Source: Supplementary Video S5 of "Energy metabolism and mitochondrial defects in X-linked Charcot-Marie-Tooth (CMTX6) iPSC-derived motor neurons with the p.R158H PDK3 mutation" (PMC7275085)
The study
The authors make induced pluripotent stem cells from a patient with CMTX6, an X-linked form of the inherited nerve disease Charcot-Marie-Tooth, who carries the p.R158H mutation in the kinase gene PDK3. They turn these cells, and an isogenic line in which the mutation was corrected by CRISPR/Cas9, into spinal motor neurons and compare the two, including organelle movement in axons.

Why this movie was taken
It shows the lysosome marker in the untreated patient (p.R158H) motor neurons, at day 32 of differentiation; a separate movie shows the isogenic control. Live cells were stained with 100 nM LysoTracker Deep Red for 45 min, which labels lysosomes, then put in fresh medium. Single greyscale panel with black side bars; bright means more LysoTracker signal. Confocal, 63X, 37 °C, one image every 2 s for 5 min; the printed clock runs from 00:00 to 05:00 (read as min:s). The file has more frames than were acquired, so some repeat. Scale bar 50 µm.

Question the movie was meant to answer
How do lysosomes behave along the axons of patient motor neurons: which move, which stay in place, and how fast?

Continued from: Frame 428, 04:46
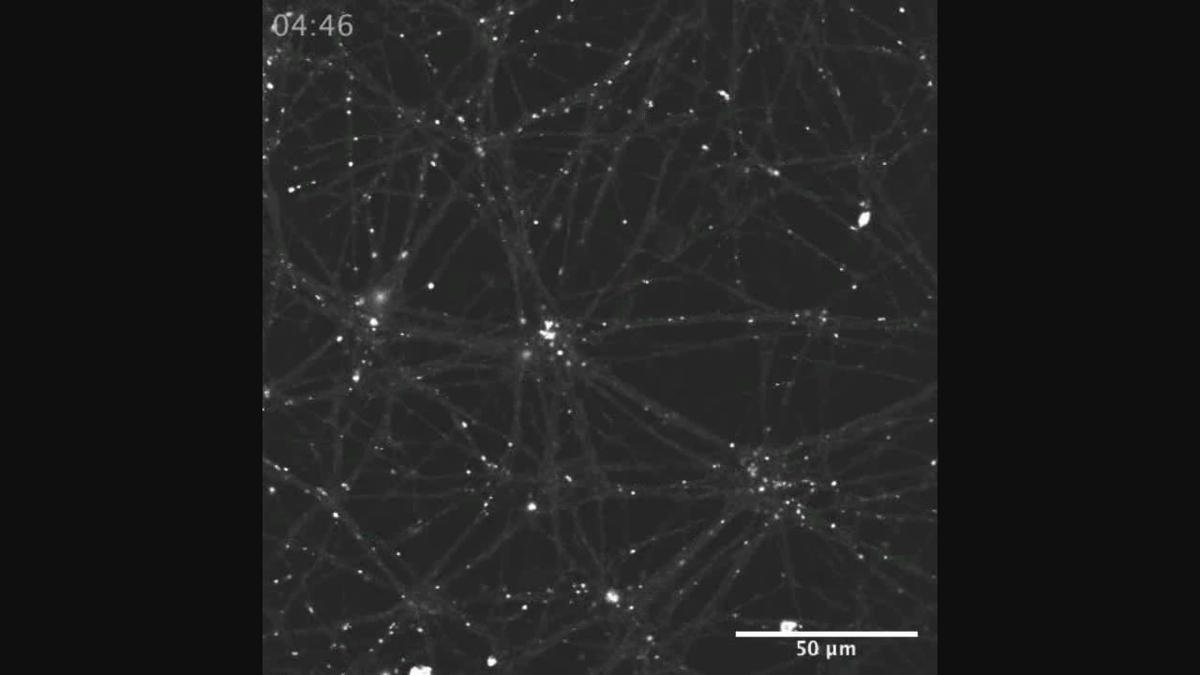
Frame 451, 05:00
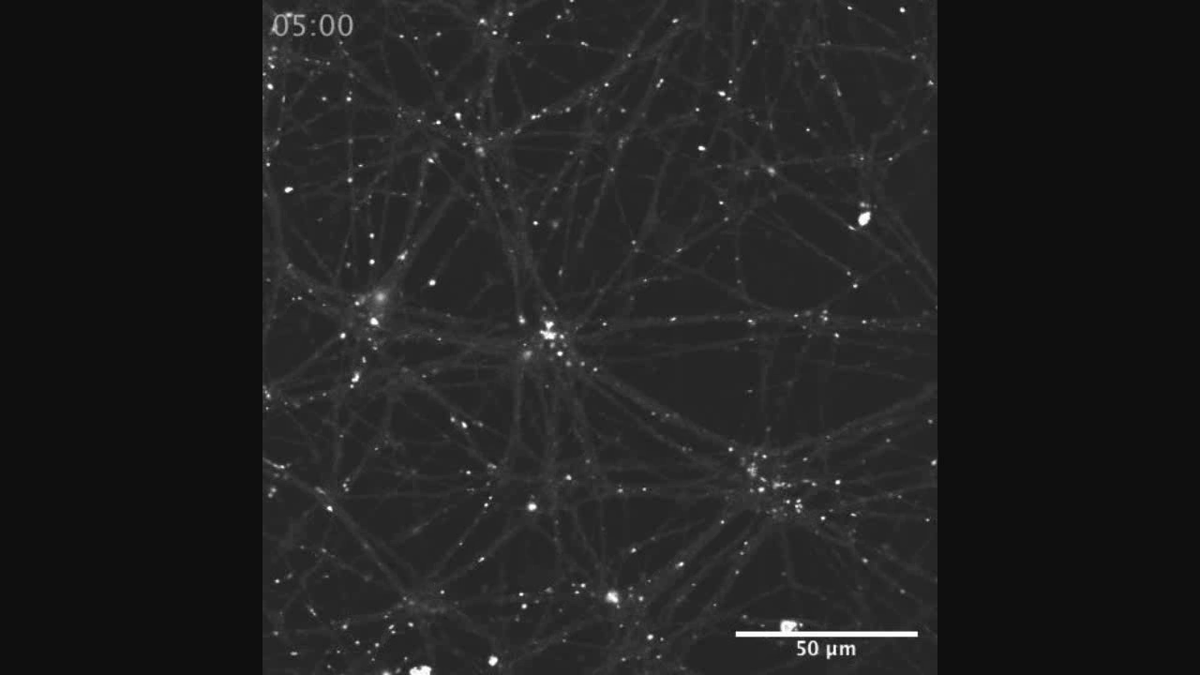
The patient neurons end the recording still switching lysosomes between travel, pause and retention. The organelle right of the left hub moves another 2.5 µm away from the hub until about 04:56, then slips back about 1.5 µm. It turns round about 5 µm from its parking place, as on its first excursion around 01:58. A repeated limit suggests a tether of fixed reach, or a local obstacle, more than a free tug-of-war between motors.

On the neurite above that hub, the recent hubward runner waits until about 04:52, then advances roughly 4 µm. Left of the upper junction, the lysosome that the creeper had overtaken moves up about 2 µm and becomes indistinguishable from it by 04:56; fusion is possible, but so is close parking. The punctum behind them does the opposite, leaving at about 04:50 and running some 13 µm back toward the junction (near 1.3 µm/s).

The central cluster and largest bodies hold throughout. Over five minutes, these axons support runs of about 0.5-2 µm/s, occasionally near 3, alongside long retention. PDK3 p.R158H thus leaves fast transport possible; whether it reduces the moving fraction or speed needs replicated population tracking against the isogenic control.

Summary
In these patient motor neurons, lysosomes (LysoTracker also marks other acidic organelles) are probably carried along neurite microtubules by kinesins and dynein. Both motors and the acidifying proton pump use ATP, whose supply overactive PDK3 limits in other work (PMC8682796). From 00:00 many small lysosomes moved while the network held still. One ran over 40 µm from the central to the left hub (00:42-01:14). Another, parked until 01:08, ran toward the central hub, stopped near 01:36 and restarted after about 50 s. Left of the upper junction, lysosomes passed head-on at 01:24, and a slow creeper was overtaken twice (02:48, 03:04) before it ran from 03:20. Opposite travellers also met on the left hub's oblique neurite at 03:49. One lysosome near the left hub wandered about 5 µm, returned to its place by 02:18 and wandered again from 04:42. The central cluster and largest bodies stayed to 05:00. Such asynchronous starts and stops suggest local control by motors, tethers or obstacles rather than culture-wide energy failure.

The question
Partly. The movers are mainly small, separate lysosomes on neurites, travelling toward and away from hubs. Sustained runs reach about 0.5-2 µm/s, two near 3 (01:16-01:22, 02:32-02:42); creepers manage 0.1-0.3. Automatic tracking of all puncta suggests that over 16 s about two thirds shift less than 1 µm and about a fifth more than 2 µm; fast, dim runners are probably undercounted. The central cluster and largest bodies stay in place; the largest may be debris. The same tracking of the single isogenic control movie gave similar figures (17-19% against 19-21% moving over 2 µm; median directed speed about 0.55 µm/s in both). One field each cannot establish or exclude an effect of the mutation. Without polarity markers, anterograde and retrograde cannot be assigned.

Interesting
First, on the strand left of the upper junction, two runs toward the junction (2.4-3 µm/s) outpaced those away from it (mostly 1.5-2), and several travellers halted near the same place by the field edge. Outward LAMP1 organelles are the faster ones in cortical axons (PMC9718525), so junction-directed travel might be anterograde; this is a guess from few runs. An EB3 polarity marker with sparse axon labelling would test it.

Second, the organelle right of the left hub went out about 5 µm twice and the first time returned to within about 0.1 µm of its place. That favours an elastic tether or docking site, though opposing motors remain possible. An ER or actin marker and acute motor inhibition could separate these.

Third, the central cluster persisted while lysosomes moved nearby. It could be a somatic degradative pool, a docking site or crowding at crossings. Its persistence is clear; its nature is unknown. A soma marker, cathepsin-activity probe and photoactivated LAMP1 would show its location, activity and exchange, with the isogenic line testing dependence on the mutation.

